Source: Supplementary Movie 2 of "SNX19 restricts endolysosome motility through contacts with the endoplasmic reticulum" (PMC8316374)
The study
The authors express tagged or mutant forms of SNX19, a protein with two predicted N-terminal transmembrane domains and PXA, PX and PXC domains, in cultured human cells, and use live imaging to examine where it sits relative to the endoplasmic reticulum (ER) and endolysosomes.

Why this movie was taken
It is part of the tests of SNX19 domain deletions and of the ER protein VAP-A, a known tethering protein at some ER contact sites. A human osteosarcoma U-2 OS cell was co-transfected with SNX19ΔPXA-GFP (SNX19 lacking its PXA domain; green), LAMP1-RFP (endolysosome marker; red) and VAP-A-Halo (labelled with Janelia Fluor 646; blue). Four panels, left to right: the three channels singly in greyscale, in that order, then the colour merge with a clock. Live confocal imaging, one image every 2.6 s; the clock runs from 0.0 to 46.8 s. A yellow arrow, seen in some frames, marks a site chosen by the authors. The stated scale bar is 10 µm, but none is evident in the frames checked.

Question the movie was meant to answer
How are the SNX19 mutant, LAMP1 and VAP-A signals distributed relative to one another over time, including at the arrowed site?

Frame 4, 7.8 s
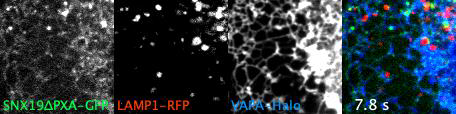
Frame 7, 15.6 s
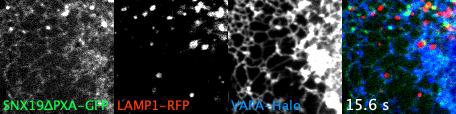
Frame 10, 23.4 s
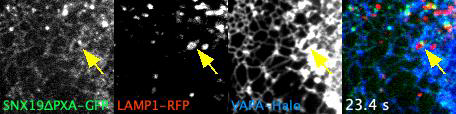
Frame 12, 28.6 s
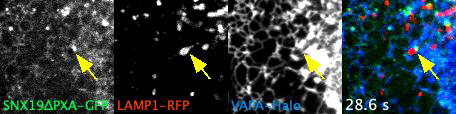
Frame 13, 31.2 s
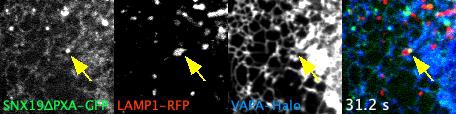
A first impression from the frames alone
SNX19ΔPXA condenses from an incomplete ring to one compact spot before and during departure. Seen: at 5.2-7.8 s the mutant forms an incomplete, one-sided ring. It narrows to an arc by 15.6 s, looks more spot-like by 23.4 s, and is a compact, brighter spot by 31.2-36.4 s. Inference: a spread-out contact or membrane domain may coalesce into one patch as the organelle is mobilised, for example by lateral flow of the mutant, peeling of surrounding ER down to one surviving contact, or local phosphoinositide enrichment. The background does not predict such a redistribution. Rival: LAMP1 in the body is also dimmer around 18-23 s and brighter later, so the organelle may have moved into better focus, and the early ring is close to noise.

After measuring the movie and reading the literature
Tether shrinks from arc to trailing spot
On one digestive organelle in one living human cell, a mutant tether protein that began as a broken arc around the rim narrowed within about half a minute to a single bright spot at the rear as the organelle moved off.

A tether joining the endoplasmic reticulum to an endolysosome can hold at one point or over a broad face. In one endolysosome, in one cell, the SNX19ΔPXA signal passes from broad to compact as the organelle leaves the dense ER. That is 1 of 1 event. Three tests that would settle the cause could not be run: volume imaging, counts of moving and still organelles, and a PI(3)P probe. The test of conserved signal came out mixed.

Seen. In the first frames the mutant marks a broken rim on the upper and right sides, around a dark centre that coincides with LAMP1. Rim contrast (64-99) exceeds the 99th percentile (57) at 829 random sites. A neighbouring endolysosome in the same ER shows the dark hole but no excess rim. The half-maximum angle falls from 210-220 degrees in frames 3-4 to 70-100 in frames 10-15, and the signal's width from about 3 to 1.4-1.9 pixels, while four nearly static puncta keep their widths. The late spot pasted into early backgrounds does not reproduce frames 1-4. The path is not smooth: frames 1, 2 and 5 show two puncta, and two cruder shape measures are not monotonic. "Arc or patches to one spot" is the fair description.

Less certain. Background-corrected excess is flat to frame 13 at one threshold, falls 19% with none and rises 19% with a stricter one; it is higher in frames 14-19 at every setting. Unclipped signal dips at frames 11-12. Redistribution is therefore favoured only weakly over local loss plus gain. The spot lies within 28 degrees of the rear in frames 11-19, but the bright side already faced that way by frames 3-4, so sweeping by motion is not shown. VAP-A still flanks the organelle in frames 8-11, and later the spot sits on a faint VAP-A rise, as if on a thin tubule. Flow, drag and peeling to one surviving contact remain open.

The main rival is rotation of a curved contact. LAMP1 size and brightness match at start and end, which weakens refocusing but not rotation. I give in-plane consolidation about 55%.

Repeats and print. The other movie cannot resolve a rim. The paper uses this movie for VAP-A; its Figs 2f and 4b,d show static partial rims, and no time course was found. The still in Supplementary Fig. 3b could not be displayed. The nearest precedent opened is dynein clustering on phagosomes. What is left as new is one tether contact watched compacting at departure.

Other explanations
1. Rotation or change of plane of a fixed curved contact: for, bright direction drifts (30, 350, 340, 330, 320, 310 deg in f1-6), shape flickers, excess rises in f14-19. Against, LAMP1 area and brightness match at start and end (64-72 px, 199-204; 67-82 px, 191-204) with only a dip at f7-10. This weakens plain refocusing but not rotation. About 25%.
2. ER background making an apparent ring: contributes, but the neighbour has no excess rim and pasted-spot controls do not reproduce f1-4. About 10% as the whole.
3. Recruitment of mutant at one point (for example PI(3)P) with loss elsewhere: fits the dip in unclipped residual and the late rise; no lipid probe. About 10%.
4. Bleed-through, bleaching, rescaling: rejected; GFP is lowest where LAMP1 is brightest in f1-7 and static puncta are stable.

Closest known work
Nearest: PMC4752818 (opened at passages): dynein goes from uniform on early phagosomes to puncta on late ones without significant change in amount, linked to directed transport. Same: angular clustering on an organelle associated with motility. Different: a motor on phagosomes, populations compared. Left as new here: one ER tether followed in time on one endolysosome as it departs, 1 event.
PMC8316374 (source, opened): same contact; static arcs and spots, no shape change in time.
PMC8302662 (opened at passages): ER tubules hitchhike on motile lysosomes; no tether condensing in passages read.
PMC7371716 (opened at passages): PDZD8/Protrudin subdomains on late endosomes; no condensing at departure in passages read.
Ten searches (20-22, 27-32, 36) of open titles and abstracts returned no closer case.

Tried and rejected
First angular script failed on a coding error and was redone. Resultant length and above-threshold rim fraction are not monotonic and are sensitive to background and arrow mask; reported as evidence against a clean trend. Simple total is noisy; the ER-corrected total is threshold-dependent, so a claim of conserved signal was dropped. Claim that the patch is swept to the rear was dropped: the bright side faced rear by f3-4. Channel lag as the cause of the offset: rejected. Movie 1 as a repeat: not resolvable. Static GFP puncta control for global focus and display changes, but are not still rim-resolved organelles, and two have little LAMP1. The arrow hides part of the lower-right side from frame 8; masked, partly blind.

